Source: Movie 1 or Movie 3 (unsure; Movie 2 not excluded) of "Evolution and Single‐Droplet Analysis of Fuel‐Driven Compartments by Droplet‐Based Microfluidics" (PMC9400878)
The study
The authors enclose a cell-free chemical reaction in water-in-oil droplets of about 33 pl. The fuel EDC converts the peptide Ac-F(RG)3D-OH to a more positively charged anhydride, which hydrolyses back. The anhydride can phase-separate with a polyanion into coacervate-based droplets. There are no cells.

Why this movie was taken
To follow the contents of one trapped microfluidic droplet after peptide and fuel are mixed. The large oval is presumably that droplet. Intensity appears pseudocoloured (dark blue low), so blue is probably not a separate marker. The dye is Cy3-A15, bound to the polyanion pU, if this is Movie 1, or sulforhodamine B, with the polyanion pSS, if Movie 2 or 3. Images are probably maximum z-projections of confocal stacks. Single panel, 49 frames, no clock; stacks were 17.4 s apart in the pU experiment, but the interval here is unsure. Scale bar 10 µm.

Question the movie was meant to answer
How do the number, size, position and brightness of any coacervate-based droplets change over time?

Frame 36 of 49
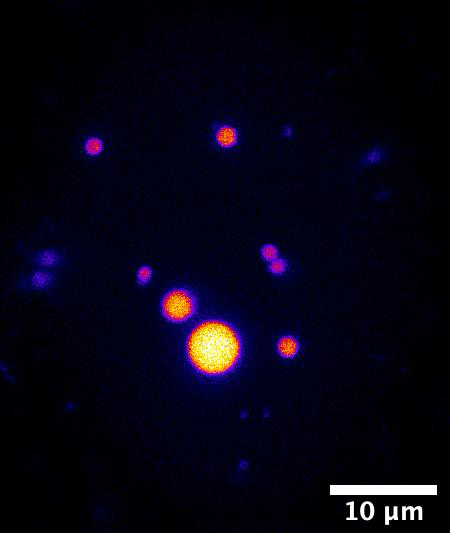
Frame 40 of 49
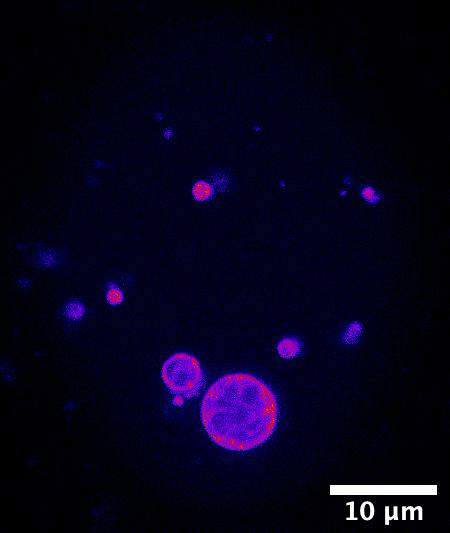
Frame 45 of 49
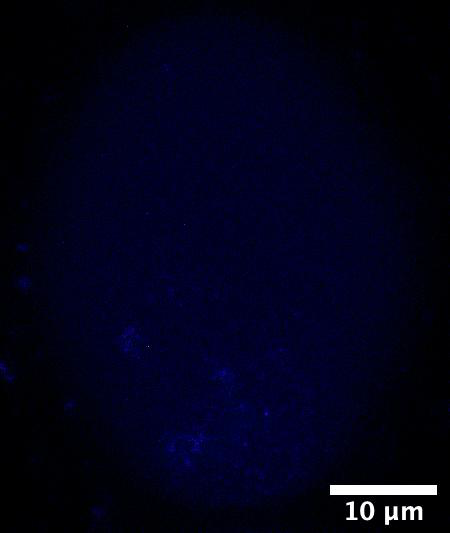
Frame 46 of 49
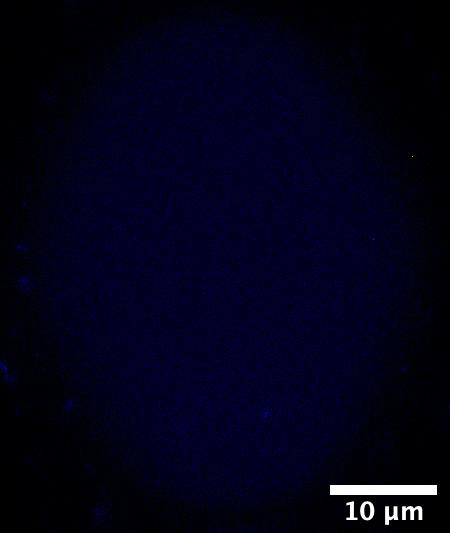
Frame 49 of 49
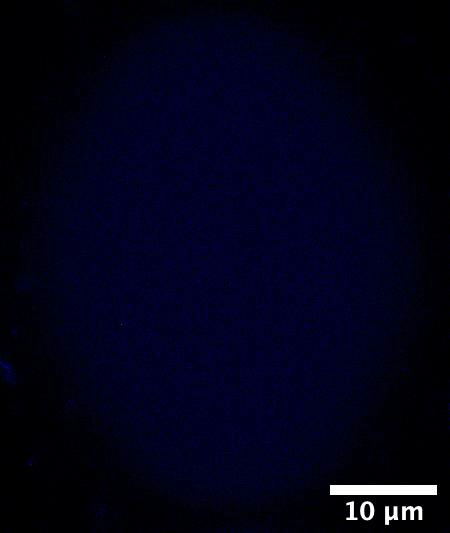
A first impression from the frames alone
Number of internal compartments depends on coacervate size: one central cavity in small bodies, a multi-compartment foam in the largest. Seen: the 5-7 µm body develops several dye-poor compartments with bright septa between them. The 3-4 µm neighbour forms one central compartment, and bodies of about 2 µm show a single dim centre a few frames later. Both onset time and compartment number therefore scale with size. Inference: this would fit a depletion or escape length of about 1-2 µm, where each compartment drains its surroundings and suppresses others nearby. A reaction-diffusion shell, with the core starved of anhydride, is another route to a single central cavity, so the two sizes might follow different mechanisms.

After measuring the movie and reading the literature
Large dissolving droplets foam; small ones look hollow
As fuel runs out, the one biggest peptide–RNA droplet in this movie fills with several watery pockets a few frames before most of its 2 µm neighbours look hollow, but pockets cannot be counted in the small ones, and size effects of this kind are already known.

When fuel runs low, the coacervate bodies in this microfluidic droplet swell, dim and hollow out. Does size set when, and into how many pockets?

First, what could not be tested. The pictures are maximum projections of planes 2 µm apart, with no single planes, so true pocket number is untested. The two other movies show no vacuoles, so there is no repeat. Everything rests on one large, one middle and five small bodies.

The timing part holds in a narrow form. The large body's centre falls from frame 38 and is half its rim value by frame 40. That image shrunk to 1.7–1.9 µm would still read 0.72–0.74, yet four of five small bodies read 0.93–1.01 at frame 40; the fifth reads 0.83. So most small bodies really hollow later. A smooth scaling with size does not hold. The fifth body, among the smallest, dims first in its class, and large-before-middle rests on a single frame where two measures disagree.

The number part is weaker. At one detector setting the large body has 4–5 pockets at frames 39–42 and the middle body 1–2; at a stricter setting they tie at frame 40, and interior variation does not separate them. The large body's foam shrunk to 2 µm also looks like one dim centre with a bright rim. One cavity per small body is therefore not shown, and the middle body's difference is only partly beyond resolution.

The best explanation is ordinary vacuole formation on fuel depletion. That deactivation outruns exchange, that pockets merge, and that a 1–2 µm depletion length sets their spacing are all inferences this movie does not test.

The source paper says vacuoles form at about 10 minutes. Supporting Fig. 3 appears to print this scene, pU with 25 mM EDC, so the file is very likely Movie S1. I found no size relation stated in what I read. Fig. 2a shows mostly single rings; Figs 1, 4 and 5 show no vacuoles.

The nearest paper, from the same group, reports larger fuel-driven droplets hollowing sooner, with multiple vacuoles fusing into one (PMC10582082). Another reports more trapped droplets in larger condensates under rapid composition change (PMC9908939), and multiple vacuoles were already seen in this pU system (PMC7560875). What is left as new is a pocket-number comparison between two bodies. Single-plane imaging of many droplets would settle it.

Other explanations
1. Resolution makes small bodies look single-cavity. For the 2 µm class this suffices: shrunk foam gives the same picture. About 0.6 that it fully explains that class. For the middle body it is only partly excluded: at 10% depth shrunk foam gives 1, 1, 2, 2 against the measured 1, 2, 1, 1. It does not explain the later onset in 4 of 5 small bodies at f40.
2. Projection: 3–4 planes of the large body overlaid, or a patchy shell, imitate a foam; a small body is caught by about one plane, possibly off-centre. Not excluded without single planes. About 0.3 that the large body has fewer pockets than the 4–5 counted.
3. Two mechanisms by size (nucleation in large, core starvation in small). Not tested; the middle body's brief 1–2 minima argue weakly for one route. About 0.1.
4. Saturation, focus or compression artefact. Control frames near saturation could hide weak early structure, so the zero count there is a weak control. Later pockets are also in Fig. S3c, at better quality. About 0.03.

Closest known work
Nearest: PMC10582082 (passages opened), same group, fuel-driven coacervates: larger droplets unstable sooner; multiple vacuoles can form and fuse into one; with less fuel, smaller droplets form none; critical radius model. Differs: DIC fuel; no count against size in the passages read.
PMC9908939 (passages opened): number of trapped dilute droplets rises with condensate size, with a critical size, in Poly-rA/PEG and G3BP1/RNA condensates. Differs: cooling or added RNA, not fuel loss; Poly-rA radii 14–38 µm.
PMC7560875 (passages opened): same peptide–poly-U system; multiple vacuoles in some droplets, growth or fusion, swelling. Differs: no size dependence in passages read.
PMC13485242: threshold size; large pU droplets vacuolise. PMC10275875: vacuoles only in certain larger DNA droplets. PMC13031873: vacuoles common in large droplets in fuel starvation. Passages opened for each.
Left as new: only the pocket-number comparison in fuel-starved pU, on two bodies.

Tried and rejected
Rejected: one cavity in 2 µm bodies as a measured fact. Rejected: 1–2 µm escape length (one projected body). Rejected: smooth scaling of onset with size (no order within the small class; large versus middle conflicts). Threshold segmentation merged touching bodies; radial profiles used instead. Profiles at f43–44 in a check (including apparently refilled centres, e.g. large 1.16 and A 1.31 at f43) were judged unstable because edges are weak or bodies distorted, and were not used. Middle deepest-pocket value at f37 (0.11) is a poor centre fit, not used.

